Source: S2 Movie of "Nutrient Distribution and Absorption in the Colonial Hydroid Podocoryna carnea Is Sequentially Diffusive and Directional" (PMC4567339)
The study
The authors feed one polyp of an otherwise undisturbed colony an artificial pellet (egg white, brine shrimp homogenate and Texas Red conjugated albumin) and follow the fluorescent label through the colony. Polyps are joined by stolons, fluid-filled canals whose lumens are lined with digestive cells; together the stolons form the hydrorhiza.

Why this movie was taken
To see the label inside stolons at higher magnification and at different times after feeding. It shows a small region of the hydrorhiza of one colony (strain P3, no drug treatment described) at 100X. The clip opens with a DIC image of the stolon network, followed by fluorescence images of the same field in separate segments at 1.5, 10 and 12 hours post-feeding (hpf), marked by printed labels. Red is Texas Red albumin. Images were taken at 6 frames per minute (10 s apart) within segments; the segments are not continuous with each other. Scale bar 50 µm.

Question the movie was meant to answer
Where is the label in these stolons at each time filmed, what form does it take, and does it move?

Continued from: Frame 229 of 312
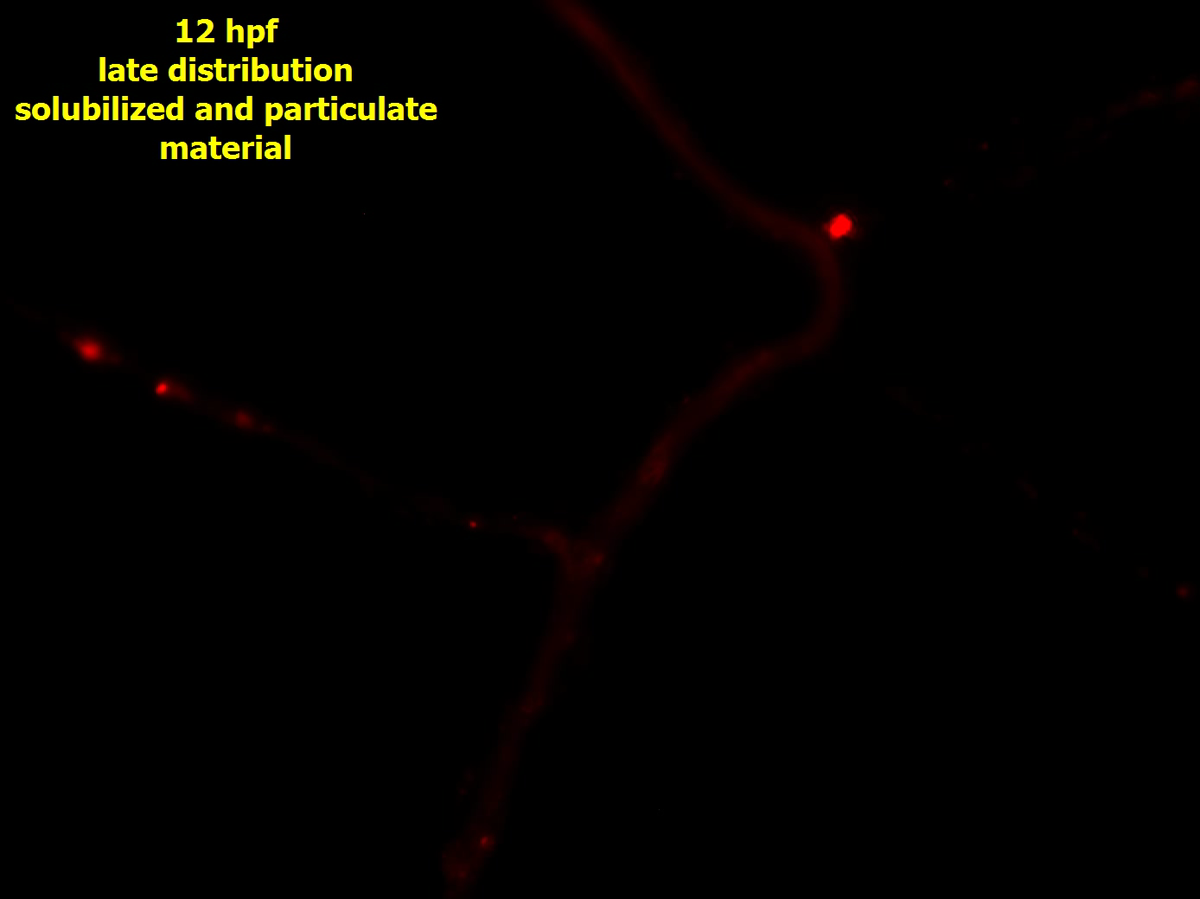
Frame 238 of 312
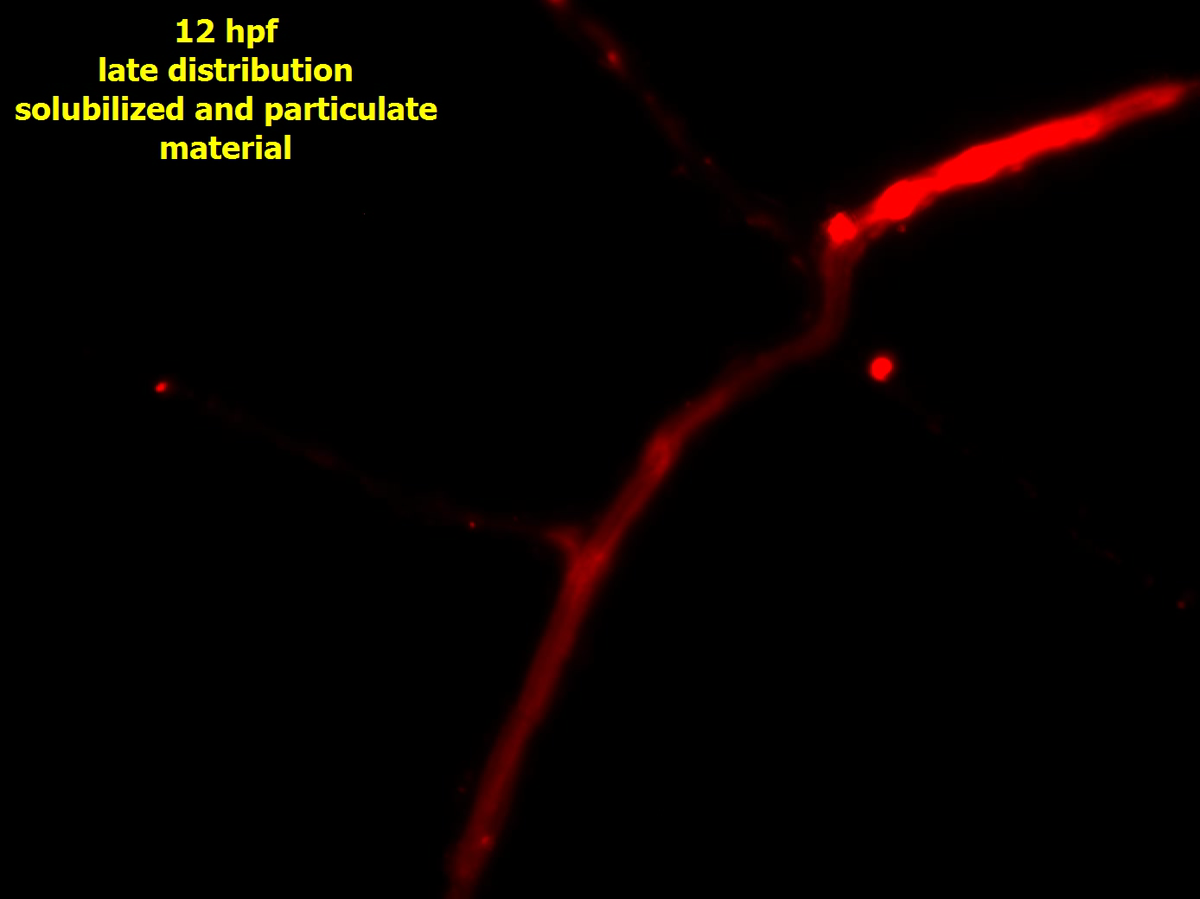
The gut fluid is being rerouted between branches every 10 to 20 s, carrying dissolved-like label and coarse residue partly independently. The smooth Texas Red glow clears to thin streaks, then refills the upper left, connecting and lower stolons and, more weakly, the upper right. Ten seconds later it has left the upper left and links the lower and connecting stolons to the upper right instead. By the next capture the glow has gone, and a chain of dense aggregates spans the upper end of the connecting stolon, the upper junction and the inner upper right stolon. The upper right group stays for about 40 s, spreading outward as the glow returns through the upper left, and then that whole canal fills with a dense, nearly continuous mass, probably packed or fast-moving particles blurred together. Shifting pressures from contracting polyps or stolons probably select the route.

The upper junction mass is still in place as material passes, so it does not seal the upper right stolon.

A round aggregate moves from the junction into the mouth of the lower right stolon within 10 s and pauses there, but no glow follows it, so flow into that branch is probably weak. The left stolon keeps its bright outer spot throughout, and the latest glow just enters its inner end.

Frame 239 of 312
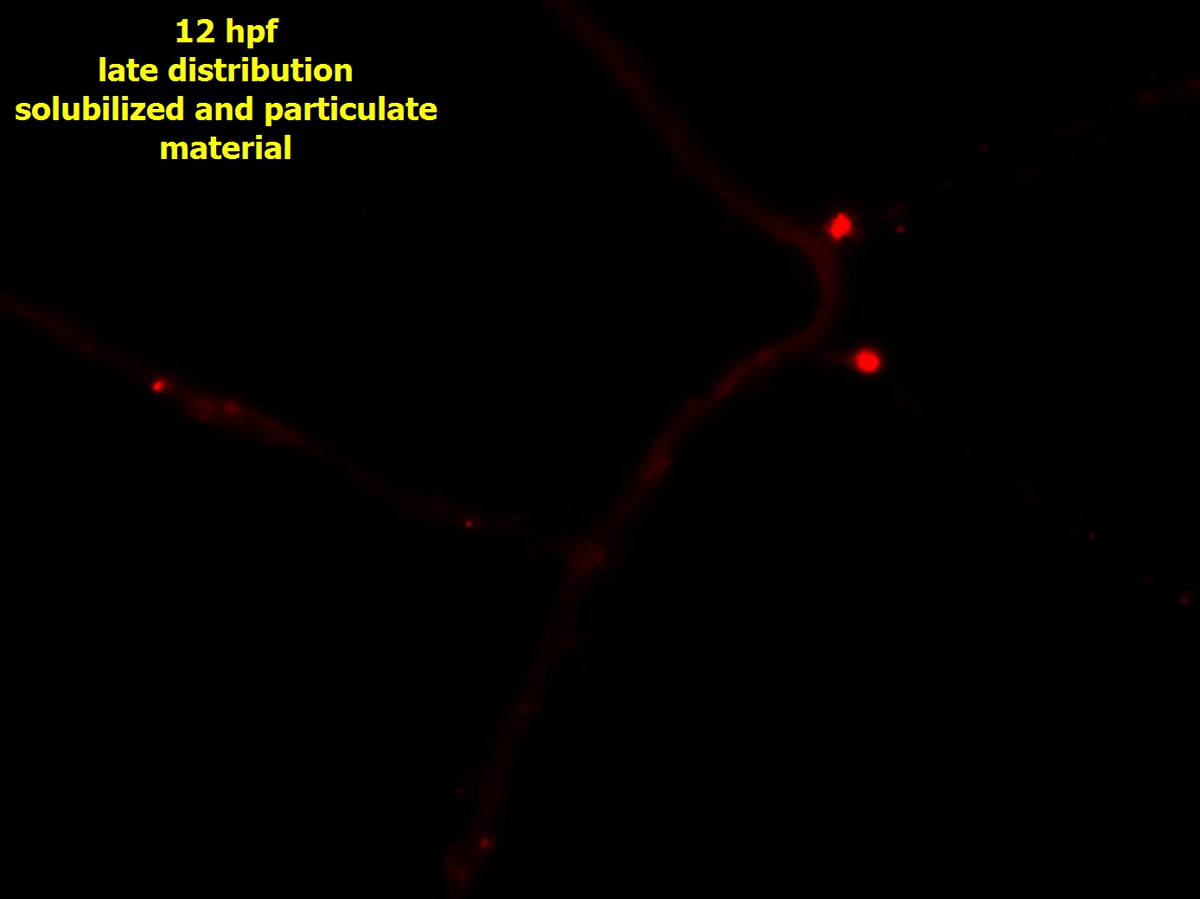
The gut fluid has switched routes again within one 10 s interval. The dense Texas Red load has left the upper right stolon, and a weak, smooth glow now runs from the upper left through the connecting stolon and faintly into the lower one. The load probably left by its outer end, since no other branch holds anything as dense, though an unseen passage or dilution into the weak glow is possible. Local pressure has probably shifted to favour the upper left route.

The emptied canal keeps only a few dim specks, so little of that load stuck or was captured during its brief stay.

The left stolon also glows, more in its outer part than near the lower junction. Dilute label may have entered from its far end or remained after a quick passage.

The round aggregate in the lower right stolon has moved back toward the junction by less than its own width, with a faint trace linking it to the connecting stolon. Weak reverse flow probably drew it there. The upper junction mass stays put, consistent with lodging.

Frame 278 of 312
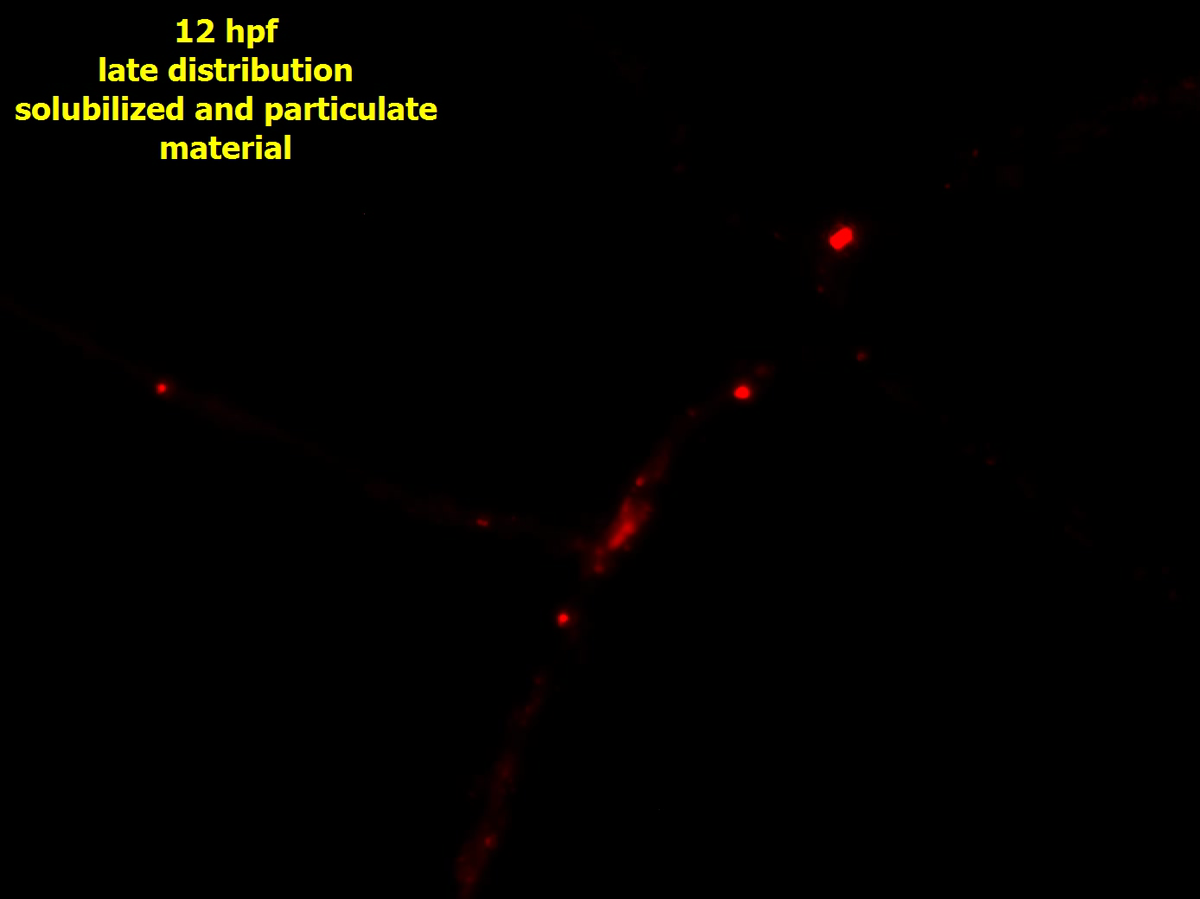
The gut fluid keeps switching routes, carrying pulses of dissolved-like label and coarse residue through all the canals except most of the lower right. Over about 6.5 minutes at 10 s per frame, the smooth Texas Red glow fades within half a minute, and the round aggregate has left the lower right stolon. Several stronger pulses follow: dense material fills the upper right stolon, then the upper left and upper right together, and later both again with weaker fills of the connecting and lower stolons. Each passes within 10 to 40 s, and quiet spells of half a minute or more come between.

Residue moves to and fro in the left stolon. Aggregates enter its outer part and work inward over about 90 s to near the lower junction; some later lie farther out again, so flow there reverses. A dense mass at the lower junction then spreads into the connecting and left stolons and is gone 10 s later. By the end another dense load has passed through the left stolon, and a fresh cluster lies just inside the connecting stolon.

The elongated patch and two left-stolon spots stay in place through all this, so they are probably held by the lining. The upper junction mass also stays, and a smaller particle rests beside it for about four minutes before leaving. A few particles and a short, faint stream enter the lower right stolon, but it does not fill.

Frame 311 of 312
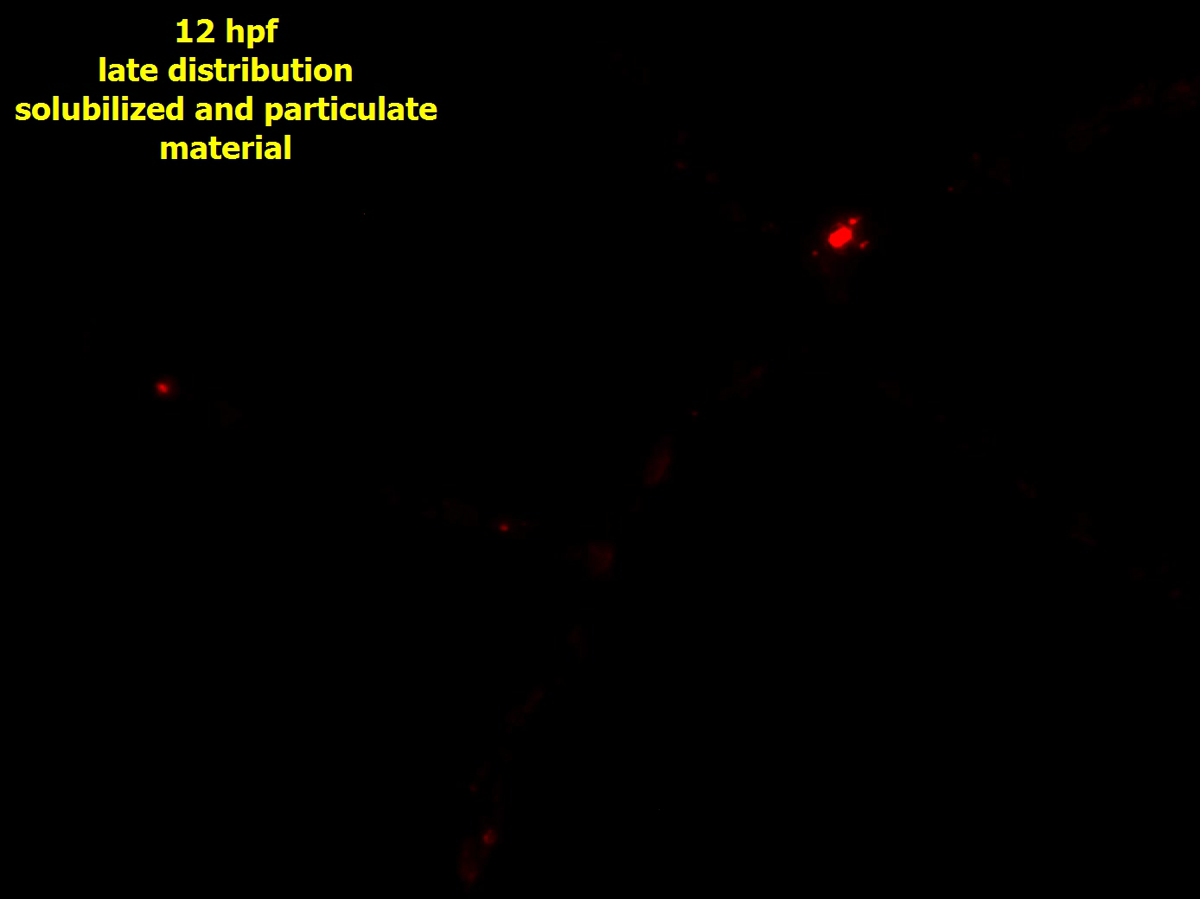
The gut fluid is still carrying both dissolved-like label and coarse residue as this segment nears its end, and flow can free a particle that had been held for minutes. Over about 5.5 minutes at 10 s per frame, the cluster in the connecting stolon breaks into separate particles and a smooth Texas Red glow fills the connecting and lower stolons, then both upper ones. Dense material next moves about the lower junction and connecting stolon for about a minute; at the same time a short stream and a row of particles enter the lower right stolon and are gone within 40 s. That branch is therefore open, though it never fills. A glow then links both upper stolons to the connecting one and clears, and aggregates appear in both upper stolons and around the junction.

A round spot near the upper end of the connecting stolon stays for about 5 minutes, shifting only a few micrometres. The glowing stream passes beside it, so it probably rested against the wall, and its disappearance within 10 s suggests loose sticking rather than uptake. The upper junction mass remains, now with small specks around it, either trapped particles or shed pieces.

The elongated patch outlasts every pulse, consistent with label held by digestive cells.

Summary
The stolons form a shared gut in which fluid carries food to distant tissue and lining cells probably capture part of it. At 1.2 hours after feeding (printed label; the background says 1.5), Texas Red albumin already occupied every visible stolon. Wall-associated clumps kept their order while soft pulses of labelled fluid passed, mostly every 90 to 100 s, and dense slugs entered, reversed, paused or left within 10 s to a few minutes. Where a slug paused for over a minute, the wall label stayed about a third brighter afterwards, while the lower right and connecting stolons did not change. Polyp contractions probably drove this flow, as known in this species (PMC3743812), but no polyp was in view. The lining itself flexed by up to about 17 µm beside the lower junction.

By 10 hours, most wall label had faded to uneven patches, probably through digestion and release, although exposure or bleaching may contribute; the far end of the lower stolon was as bright as before. Flow persisted, carrying mainly separate particles and loose aggregates, with a few brief streams. At 12 hours, a smooth, dissolved-like glow also pulsed through the upper left, connecting and lower stolons, and at times the left or upper right. Dense aggregates took partly independent routes. A few stationary patches persisted through these pulses, suggesting that retention and transport continue side by side long after a meal.

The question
The movie answers this partly. It clearly shows label moving in lumens at all three times: dense slugs and soft pulses at 1.2 hours (frames 22–112), particles and brief streams at 10 hours (128–189), and aggregates plus a smooth glow at 12 hours (199–311). It also shows stationary label along the walls, abundant early (21–126) and sparse later (127–311). Stable patterns as slugs come and go, and wall label that rises where a slug paused, favour uptake by digestive cells, but these images cannot separate internal vesicles from surface-stuck particles. Nor do they prove that the glow is dissolved. The segments are displayed with different baselines, and the 12-hour one hides the faintest signal, so brightness cannot be compared directly between them. Gaps hide the transitions, and 10 s sampling leaves many flow directions uncertain.

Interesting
1. A dense mass about 9 µm across stayed at the upper junction throughout the 12-hour segment, about 20 minutes, while fluid passed beside it. It could be waste lodged in a sheltered pocket or held by the lining. Its persistence is certain; the cause is not. Confocal stacks and tracer beads could locate it relative to flow.

2. At 12 hours the smooth glow favoured some branches and never filled the lower right stolon, which had carried slugs at 1.2 hours and streams at 10 hours and still admitted a few particles. Other observers have seen closed branches on stolons with active flow, and stolon muscle has been proposed to close the lumen (PMC3743812). I am moderately confident of selective routing; closure is a guess. Faster imaging of lumen width, flow and neighbouring polyps could test this.

3. At 1.2 hours pulses came mostly 90 to 100 s apart, and pulses near that spacing were only weakly detectable at 12 hours. This probably reflects polyp pumping. Filming polyps and stolons together would show which polyps set the rhythm.

4. Wall label faded unevenly, and an elongated patch in the connecting stolon kept its place from 10 to 12 hours. Some digestive cells may capture more or process it more slowly. Persistence is clear, cell identity uncertain. Membrane and lysosome markers, with repeated imaging of the same cells and bleaching controls, would help.

